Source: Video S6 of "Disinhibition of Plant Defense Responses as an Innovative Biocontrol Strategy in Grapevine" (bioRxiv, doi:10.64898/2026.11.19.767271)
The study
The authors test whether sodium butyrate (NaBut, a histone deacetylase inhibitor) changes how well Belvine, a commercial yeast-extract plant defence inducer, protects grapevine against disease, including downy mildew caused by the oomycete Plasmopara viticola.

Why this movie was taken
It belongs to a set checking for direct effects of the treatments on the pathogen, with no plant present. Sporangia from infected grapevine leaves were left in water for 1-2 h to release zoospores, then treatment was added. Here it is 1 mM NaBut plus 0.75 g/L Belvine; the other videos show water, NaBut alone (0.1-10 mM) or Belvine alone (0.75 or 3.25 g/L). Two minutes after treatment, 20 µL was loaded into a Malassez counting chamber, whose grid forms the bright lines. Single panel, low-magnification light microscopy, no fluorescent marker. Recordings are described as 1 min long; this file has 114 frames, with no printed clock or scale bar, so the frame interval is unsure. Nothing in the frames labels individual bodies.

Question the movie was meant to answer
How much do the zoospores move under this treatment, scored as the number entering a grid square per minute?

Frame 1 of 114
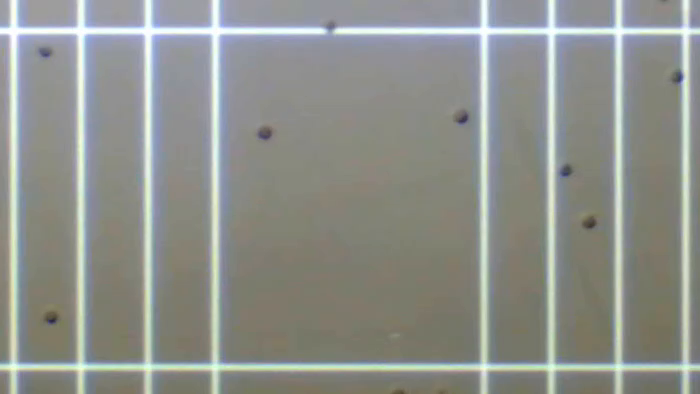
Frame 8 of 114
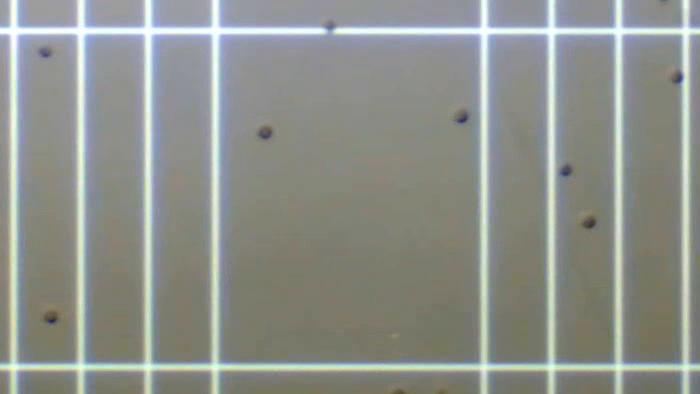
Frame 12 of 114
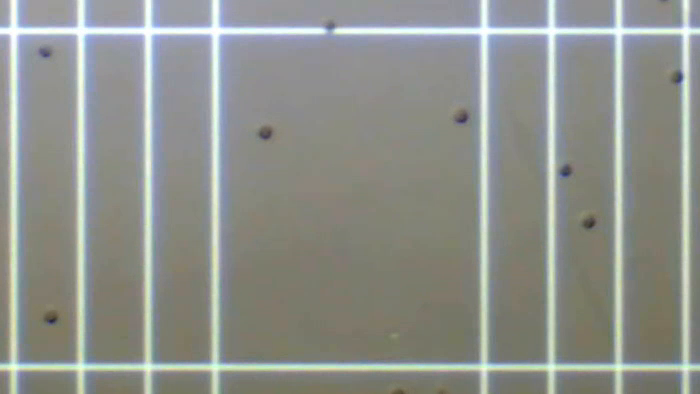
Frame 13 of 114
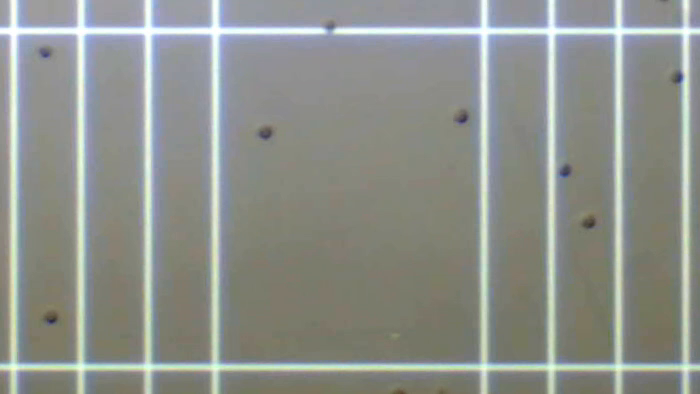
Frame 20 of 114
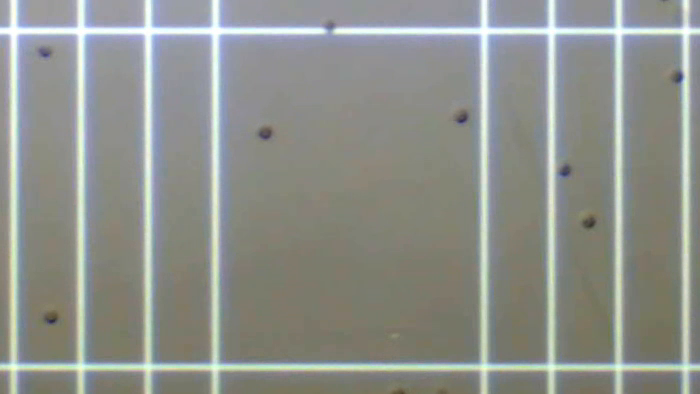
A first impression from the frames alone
Motility loss is all-or-none and complete before recording starts. Frames: no body swims, circles, rocks in place or restarts, no blurred swimmer crosses, and entries into the rectangle stay at zero. Knowledge: many stresses leave a mixed population with slow, circling or jerking zoospores. The earlier notes report active swimming in water and in NaBut alone. Inference: the Belvine-containing treatment probably stops swimming directly within minutes, which would make a product described as a plant defence inducer also act on the pathogen. The movie cannot separate Belvine alone from the combination.

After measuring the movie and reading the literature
Yeast-extract product stops downy mildew zoospores swimming
In the one filmed field with a yeast-extract plant protection product plus butyrate, 0 of 8 zoospore-like bodies swim and no swimmer crosses, while swimmers cross all 5 fields without the product; the paper already plots and states this.

Downy mildew reaches grapevine leaves by swimming zoospores, so a product that stops swimming could protect without any plant response. The first reader saw no swimming in the NaBut plus Belvine movie and inferred a direct action of Belvine.

Some needed tests are missing. Nothing was filmed before or during the first two minutes, the Belvine-alone movies were not available to me, and no same-batch water movie or pH, osmotic or formulation control could be identified. This movie alone therefore cannot name the cause.

The stillness is real. In the single field, 0 of 8 tracked bodies swim; they end 0.5 to 2.8 pixels from their start, about 2 micrometres at most on an inferred scale, within Brownian range. A moving-body detector finds no track in this movie, but 73 track fragments in water and 24 to 52 in the four NaBut movies, so swimmers appear in 5 of 5 Belvine-free fields. An artificial swimmer placed in the movie was found in 38 of 38 tested frames down to 1 pixel per frame at quarter contrast.

Some measurements narrow the claim. A faint body in the top corner creeps about 6 pixels, and two bodies shift steadily, so 'still' means 'not swimming'. Below 0.5 to 1 pixel per frame, faint movers would be missed. Zero entries to one rectangle is weak evidence by itself, since the detector counted only one in the 1 mM NaBut movie. At least three bodies also stay put in the 10 mM NaBut movie without Belvine. The still bodies resemble swimmers but are slightly larger on average; that they are arrested or encysted zoospores is inferred.

The direct effect of Belvine is supported mostly by the paper. Figure S3C puts motility at zero for the combination and for Belvine alone at both doses, and at about 92% for 1 mM NaBut, over three experiments. The words 'all-or-none' are not shown: eight bodies in one field cannot exclude a small motile fraction, and dinactin-treated zoospores slow and circle before stopping.

The authors state the result, compare it with an EFSA assessment, and discuss why it does not bring strong protection on plants at the low dose. The nearest other paper found that a defence-inducing plant extract completely stopped the same zoospores in the same two-minute chamber assay. Nothing new is left beyond an independent count.

The mechanism stays open: a yeast component, a formulation ingredient, acidity or salts. Filming the first two minutes with matched controls, then a rinse and viability test, would decide.

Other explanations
Rivals 1, 3, 5 and 6 are alternatives to a direct Belvine effect as the cause of the stillness; rival 2 is about mechanism. 1) Poor or aged batch, or natural encystment: about 0.05. For: no same-batch water movie is identified, and at least three in-focus bodies in S5 (10 mM NaBut, no Belvine) also stay in place in every frame, so stillness of single bodies is not specific to Belvine. Against: S5 still has many swimmers, and Fig. S3C uses three experiments relative to water. 2) Physicochemical or formulation effect instead of a yeast component: cannot be told apart, about even; compatible with the best explanation. No such control was found for the zoospore assay in a keyword search. 3) Combination-specific effect: about 0.02; Belvine alone is also plotted at 0%. 4) Frozen or repeated frames: rejected; frames differ and the corner body drifts. 5) Still bodies are debris or spores of another kind and swimmers simply absent: about 0.03; sizes overlap swimmers but run slightly larger. 6) The slow shifts of D, E and the corner body are weak swimming: under 0.03; D and E are within Brownian range, and the corner body was judged only by its smooth slow creep.

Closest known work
Source preprint (opened): same result, with Belvine alone. Nearest other paper, PMC6068391 (opened): a plant extract that induces grapevine defence also 'completely stopped the motility' of released P. viticola zoospores, counted in a Malassez chamber 2 min after treatment at 0.5 g/L; same assay, same total stop and same dual action, different product. PMC5114239 (opened): dinactin stops and lyses 100% of P. viticola zoospores within 15 min at 1 ug/ml, after slowing and circling; defined compound, arrest stages described. PMC13164691 (opened): another S. cerevisiae extract, UPSIDE, may act directly on P. viticola in leaf discs, evidence called preliminary. PMC6640177 (abstract only, not opened): bacterial lipopeptides with direct and defence effects. EFSA 2018 could not be reached. Left as new: nothing beyond the preprint, apart from an independent track count.

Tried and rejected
Rocking or residual beating by centroid jitter and orientation (SD 0.06-0.18 rad): no clear signal, but no known rocking case was available as a check, so this is weak. Automated counting of still bodies failed because it picked up grid lines, so no still fraction is compared across movies. One detector run crashed and one large sensitivity run returned no output; both were redone. Absolute speed could not be set: no clock, and no timing metadata in the folders. Lower track numbers in S3 and S4 are single fields and were not read as a dose effect. Searches found no open paper on Belvine or cerevisane and zoospore swimming.

